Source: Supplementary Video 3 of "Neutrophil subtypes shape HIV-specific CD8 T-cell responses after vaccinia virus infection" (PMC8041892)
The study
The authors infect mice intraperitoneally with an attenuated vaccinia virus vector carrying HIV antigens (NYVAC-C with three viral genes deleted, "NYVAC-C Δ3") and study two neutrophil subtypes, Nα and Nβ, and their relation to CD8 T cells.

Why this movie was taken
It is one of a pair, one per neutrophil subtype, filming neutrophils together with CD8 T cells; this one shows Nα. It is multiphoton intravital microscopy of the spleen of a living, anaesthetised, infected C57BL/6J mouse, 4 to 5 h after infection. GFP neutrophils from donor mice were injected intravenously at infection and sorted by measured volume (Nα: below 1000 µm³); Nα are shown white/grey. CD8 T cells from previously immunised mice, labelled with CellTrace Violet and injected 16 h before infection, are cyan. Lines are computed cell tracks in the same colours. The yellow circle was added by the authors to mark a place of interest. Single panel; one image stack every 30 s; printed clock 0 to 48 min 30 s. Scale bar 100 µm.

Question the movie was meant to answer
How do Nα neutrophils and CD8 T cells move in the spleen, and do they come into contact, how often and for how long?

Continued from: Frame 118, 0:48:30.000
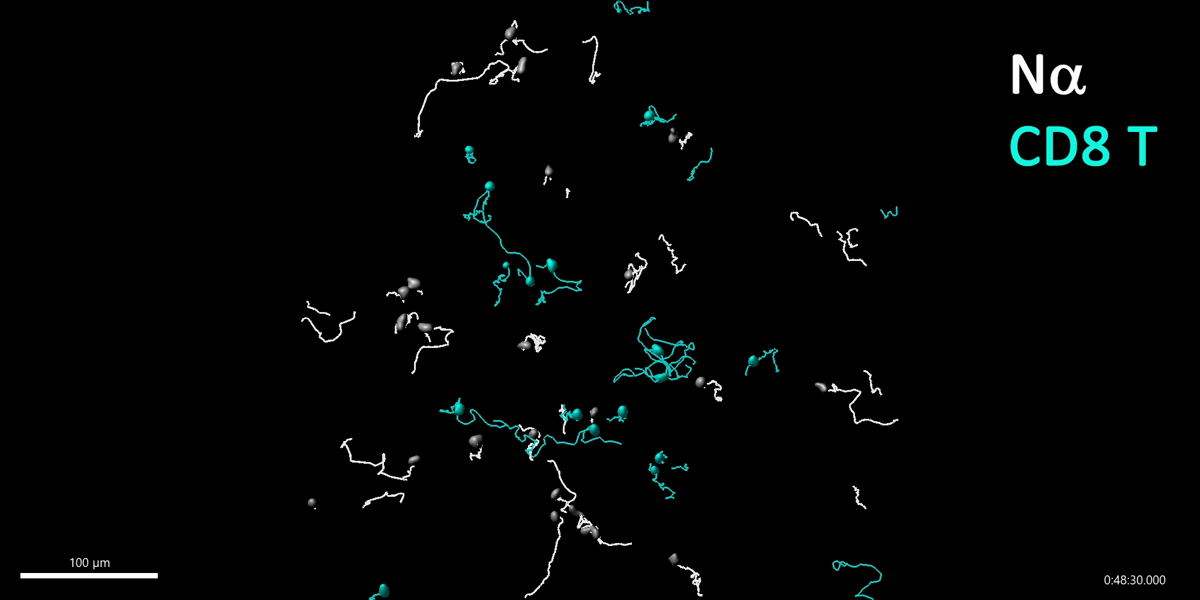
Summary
In the infected spleen, Nα neutrophils and CD8 T cells share tissue as sparse, individually moving cells. Both alternate local pauses with elongated, amoeboid crawling; some Nα cover 15 to 50 µm, while others stay almost still. Nα also appear and vanish, probably by changing depth; one simultaneous loss at 29.5 to 30 min is a shift of the imaged volume.

In the marked region, the first CD8 T cell meets several Nα in turn. One lies against it from 2 to about 10 min, a second from about 9 to 21 min. An Nα is not resolved until 25.5 min, when one re-emerges beneath it. A further Nα touches it from about 30 to 33.5 min, and it touches the upper one again at 36.5 to 37.5 min before crawling away. Its pace falls from about 6 to 2 µm per minute during the first contacts and recovers to nearly 5 as it leaves. A second CD8 T cell has an Nα beside it from about 2 to 19.5 min, with an interruption near 9 to 11 min, then stays put without one. By 48.5 min the first T cell has approached another Nα but remains about 6 µm away. The contacts look reversible and fit serial scanning, but their function is unseen.

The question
Partly answered. Both populations mix local wandering with bursts of crawling. Close apparent contacts are uncommon: I saw them on two CD8 T cells among about 16 visible at 42 min. Single contacts lasted from about 1 to 12 min, or about 17 min for the second T cell if its interruption is ignored. The frames at 6, 12.5, 18.5, 28.5 and 32 min support contact; those at 22, 42 and 48.5 min show separation or a near approach. Flattened depth, rendered surfaces and disappearing cells prevent proof of membrane contact or a reliable frequency. The paired Nβ movie shows the same T cells in the same field, so some T cells that look alone here have an Nβ nearby; whether Nα contacts exceed chance is not tested.

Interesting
First, the second CD8 T cell stays confined after its Nα leaves. The paired movie shows no Nβ within 60 µm of it, so neither neutrophil type explains this. Stroma or an unlabelled antigen-bearing cell may hold it; confinement is fairly clear, the cause speculative. In Listeria-infected spleen, memory CD8 T cells arrest on antigen shown by dendritic cells [PMC8442869]. Stromal, dendritic-cell and calcium reporters, plus T cells of irrelevant specificity, would test this.

Second, either partner can end a contact: an Nα crawls off a still T cell at 20 min, and a T cell crawls off a still Nα at 38 min. Detachment may depend on each cell's motility or weakening adhesion. Both separations are clear, but they are single events. Blocking LFA-1 or MHC class I during imaging, with 3D distance measurements, would test their control.

Third, several Nα form a loose row around 42 min that partly loosens by 48 min, although another Nα then joins. This could reflect a tissue channel or a brief attractant; I am unsure, and chance is possible. Vessel and stromal labelling, LTB4 or CXCR2 blockade, and comparison with randomised positions would help.

